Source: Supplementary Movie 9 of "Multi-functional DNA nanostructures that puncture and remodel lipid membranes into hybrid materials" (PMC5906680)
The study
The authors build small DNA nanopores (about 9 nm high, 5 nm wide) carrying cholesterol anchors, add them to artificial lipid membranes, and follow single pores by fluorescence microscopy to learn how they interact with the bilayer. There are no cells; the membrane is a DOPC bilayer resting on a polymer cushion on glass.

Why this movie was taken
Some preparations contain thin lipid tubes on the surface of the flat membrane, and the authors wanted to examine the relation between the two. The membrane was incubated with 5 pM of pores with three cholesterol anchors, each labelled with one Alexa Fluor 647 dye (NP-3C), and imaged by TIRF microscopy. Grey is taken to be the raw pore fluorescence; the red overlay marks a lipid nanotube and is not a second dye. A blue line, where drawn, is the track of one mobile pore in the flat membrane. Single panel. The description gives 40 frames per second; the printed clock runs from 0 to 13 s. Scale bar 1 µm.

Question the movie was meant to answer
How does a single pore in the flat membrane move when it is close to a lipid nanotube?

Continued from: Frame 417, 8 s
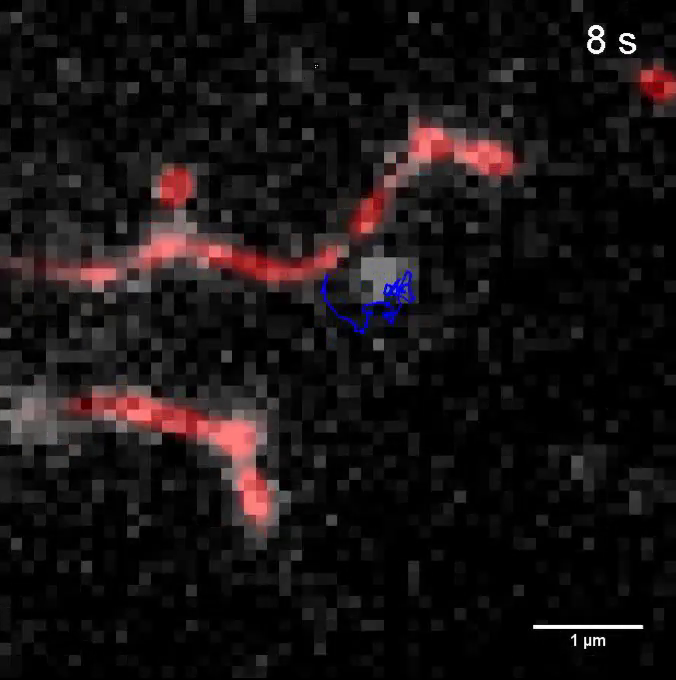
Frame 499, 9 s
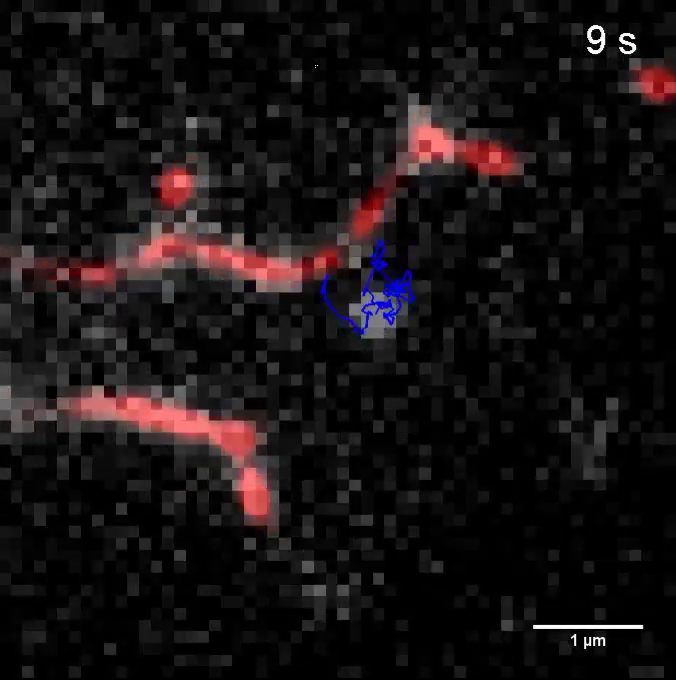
The pore drifts out of its slow patch toward the upper nanotube and hovers in front of the bend, then leaves again on the side it came from. For about a second and a half its dye stays roughly 0.3 to 0.5 µm from the tube. It comes nearest, about 0.25 to 0.3 µm, beside the swelling just past the bend, and finally retreats to about 0.7 µm. The track's long straight steps toward and away from the tube span stretches in which positions were missed; its dye moved there gradually. Leaving the patch unaided shows that whatever slowed it there, cushion drag, a defect or chance, was not permanent trapping.

I count this as a fifth approach, but it is more distant than the others, so contact is doubtful and ordinary diffusion could turn the pore at this distance. It adds little to the case for an obstacle. The long hover shows again that the pore can stay local without clear contact, so it gives no firm support for capture.

Dye signal persists on the tube's thin stretch while the tracked pore is clear of it, probably from other pores. The faint distant spot stays where it was, as an immobile source should.

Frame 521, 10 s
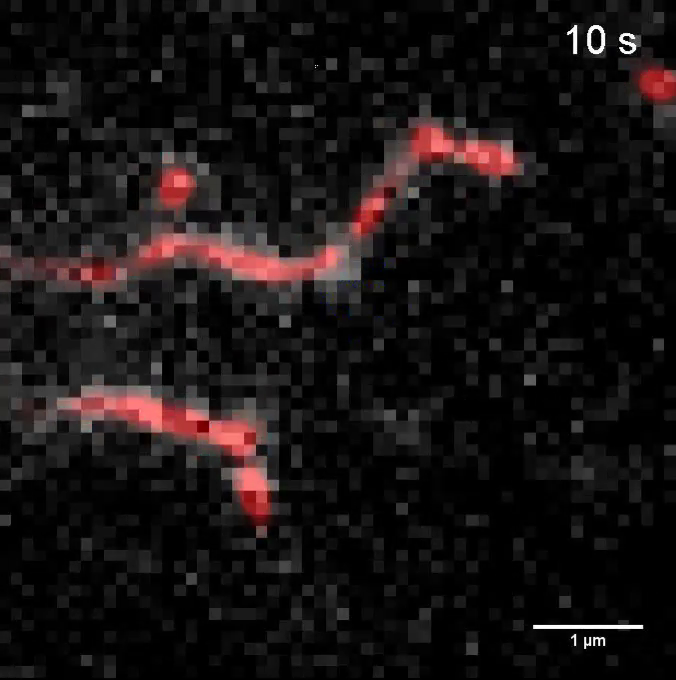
The pore approaches the upper nanotube's bend a sixth time and, unlike before, has reached the tube itself by the end of the interval. For the first quarter of a second or so it makes only small steps about 0.4 to 0.65 µm from the tube. It then moves almost straight in. The track stops about 0.15 µm from the tube's midline, while the pore's dye goes on to within about 0.1 µm. Its net shift of about 0.5 to 0.65 µm in less than half a second is fast for its earlier diffusion, but one such run is not improbable in ten seconds, so no pull from the tube is needed.

The track then ends, and the last dye signal lies at the bend, where it can no longer be separated from the tube. Here merging with tube dye probably defeated the tracking, since the signal itself shows close approach. The pore may be touching the tube's base, slipping beneath it or entering its membrane; none can be distinguished yet. No signal emerges on the far side, so crossing remains unseen. Whether the pore reappears on the same side will be the next test of a barrier.

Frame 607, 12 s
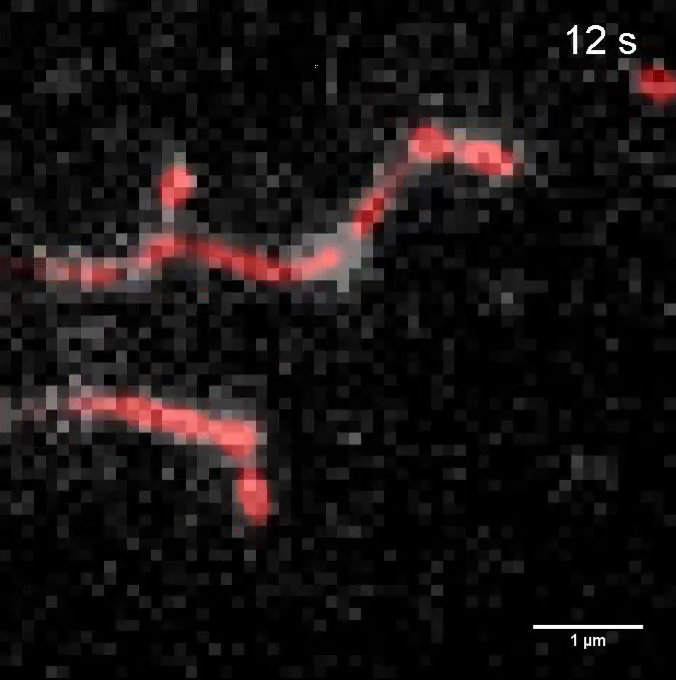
The pore has moved onto the line of the upper nanotube at the bend and stays there, so the sixth approach differs from all the earlier ones. A compact dye patch covers the tube, centred on its midline and bordering both sides, throughout the interval. During the earlier lingering the dye had sat about 0.25 µm off on the near side. The bend is about twice as bright as when the pore was away, and the rise begins just as the tracked pore arrives and vanishes from the flat membrane. Other pores have lit the bend before, but only for a few tenths of a second, so this is very probably the tracked pore although no track is drawn.

In this 1.7 s a free pore would typically move about 0.6 to 0.7 µm, but the patch only jostles by about 0.1 µm. This revives the case for holding, which I had weakened: a simple obstacle would turn the pore away but not keep it. The pore may be wedged beneath the tube, bound at its contact with the sheet, or inside the tube's membrane at the bend; height is not resolved here. It has not come out on the far side, so it has reached the tube's line without yet crossing it.

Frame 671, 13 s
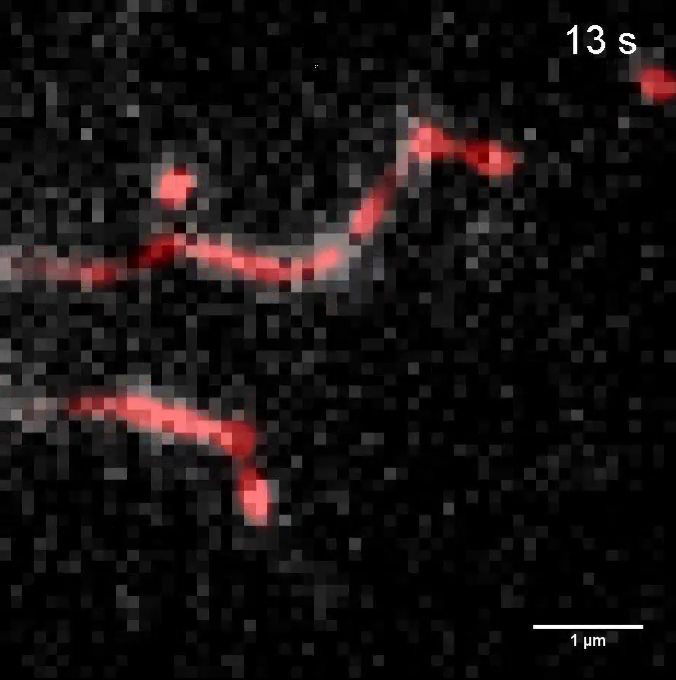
The pore remains on the line of the upper nanotube at the bend, without release or crossing, but it is not rigidly stuck. Its dye patch slides about 0.3 µm along the shaft, away from the bend, then returns, all within 1.3 s. Across the tube it scarcely moves and stays centred on the midline, rather than on the near side. The pore is therefore free to creep along the tube's line but not to step off it. Together with the previous interval, the stay reaches about three seconds, in which a free pore would typically move about 0.8 µm.

Confinement across the line with slow motion along it fits a pore caught where the tube lies on the sheet, or one held within a short stretch of tube membrane. Unhindered entry is less likely, because a pore moving fast in the tube should spread its signal along it. Other pores cannot be fully excluded, but a patch bright in every frame is unlike the tube's usual flicker.

Overall, five approaches ended in same-side return and the sixth in retention on the tube. The tube thus probably hinders free passage and can hold a pore at its line, but one pore's random walk cannot show how general this is.

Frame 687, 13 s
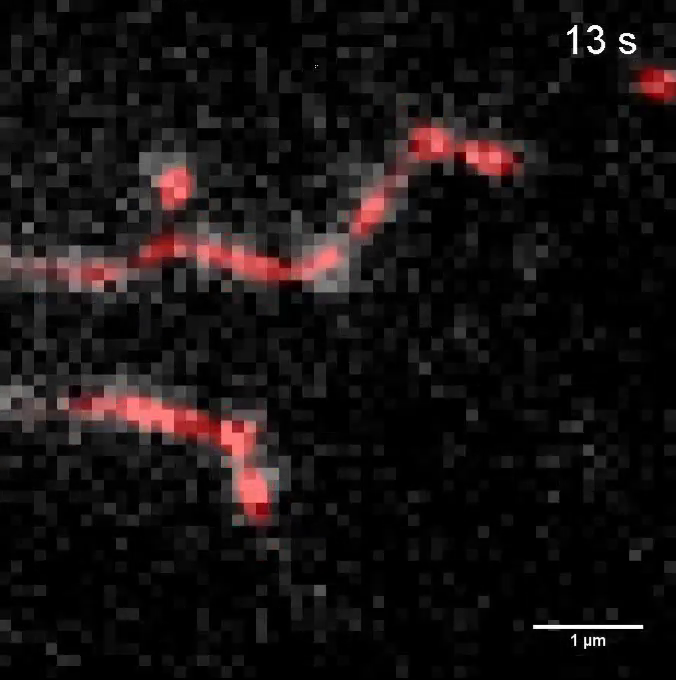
The pore stays on the line of the upper nanotube at the bend, with no release and no crossing. Its dye remains as bright as in the preceding seconds, still centred on the tube, and only jostles by about 0.1 µm along it. No comparable patch moves into the flat membrane on either side, so the sixth approach ends in retention as far as the movie shows.

The interval lasts only about a third of a second, in which a free pore would typically move about 0.3 µm, so by itself it adds little to the case for holding. What matters is that it extends an unbroken stay of more than three seconds. A pore caught at the tube's contact with the sheet and one confined to a short stretch of tube membrane would look the same here, so I cannot choose between them. Dye along the shafts and at the lower tube's end only flickers.

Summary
Cholesterol anchors hold a DNA nanopore in or on a fluid DOPC bilayer, where it can diffuse sideways. In flat membrane the tracked pore wandered randomly at about 0.05 µm²/s. This is far below the 2 to 3 µm²/s reported for a lipid dye in another supported bilayer (PMC4704007), probably because of anchor drag or contact with the cushion. It started beside the upper nanotube's bend, returned within the first second, and lingered there until about 1.6 s. By 2 s it was back in flat membrane. It entered the gap between the tubes at 3 to 4 s but turned back before contacting the lower one. It approached the bend again at about 5.2 and 6.3 s, and hovered in front of it from about 8.3 to 9.8 s, each time leaving on the side it came from. Its slow mobility was unchanged after each release. At about 10.4 s it moved onto the tube's line at the bend, and the track ended. A compact dye patch then stayed on the tube's midline to the end at 13.7 s. Weaker dye signal fluctuated along both tubes, probably from pores in or on their membrane.

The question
Partly answered. Close to the nanotube the pore diffused irregularly, sometimes along the edge, and never crossed visibly. Five approaches ended on the original side, as shown by the intervals at 0 to 2, 5, 6 and 8 to 9 s; the last came no nearer than about 0.3 µm. The sixth ended differently. For over three seconds, in the intervals at 12 and 13 s, the dye was centred on the tube and spread only about 0.02 µm across it and 0.1 µm along it, with one slide of 0.3 µm. Over similar times in flat membrane the pore spread by at least 0.14 µm in every direction. The tube, or its contact with the bilayer, therefore probably hinders free passage and can hold a pore on its line. No track is drawn then, but the bend doubled in brightness just as the pore arrived, so identity is very likely. One pore, missed positions and optical resolution leave chance reversals and brief tube entry possible.

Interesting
The retained pore may be wedged beneath the tube, bound at its contact, or held in a short stretch of tube membrane. Free travel inside the tube is unlikely: in the study's movie of tube diffusion, pores run a micrometre or more along a tube within a few tenths of a second. Confidence in retention is fairly high; in its cause, low. A separate lipid dye and differently coloured sparse and bulk pores would show where it sits.

Dye flickers along the tubes in patches that persist for about 0.1 to 0.2 s, longer than frame noise. Pores in tube membrane, moving faster than in the flat sheet, would explain this, though single pores are not resolved. In the study's bleaching movie a tube recovers from one end and later than the flat bilayer around it, suggesting lipids enter mainly there and not along the shaft. Finding such junctions in this field would tell whether the bend is one.

The pore alternates between slow patches and longer moves far from any tube. Cushion contact, small defects or chance could explain this; my confidence in a real cause is low. Many tracks compared with simulated diffusion, softer cushions and pores with fewer anchors could separate these causes.

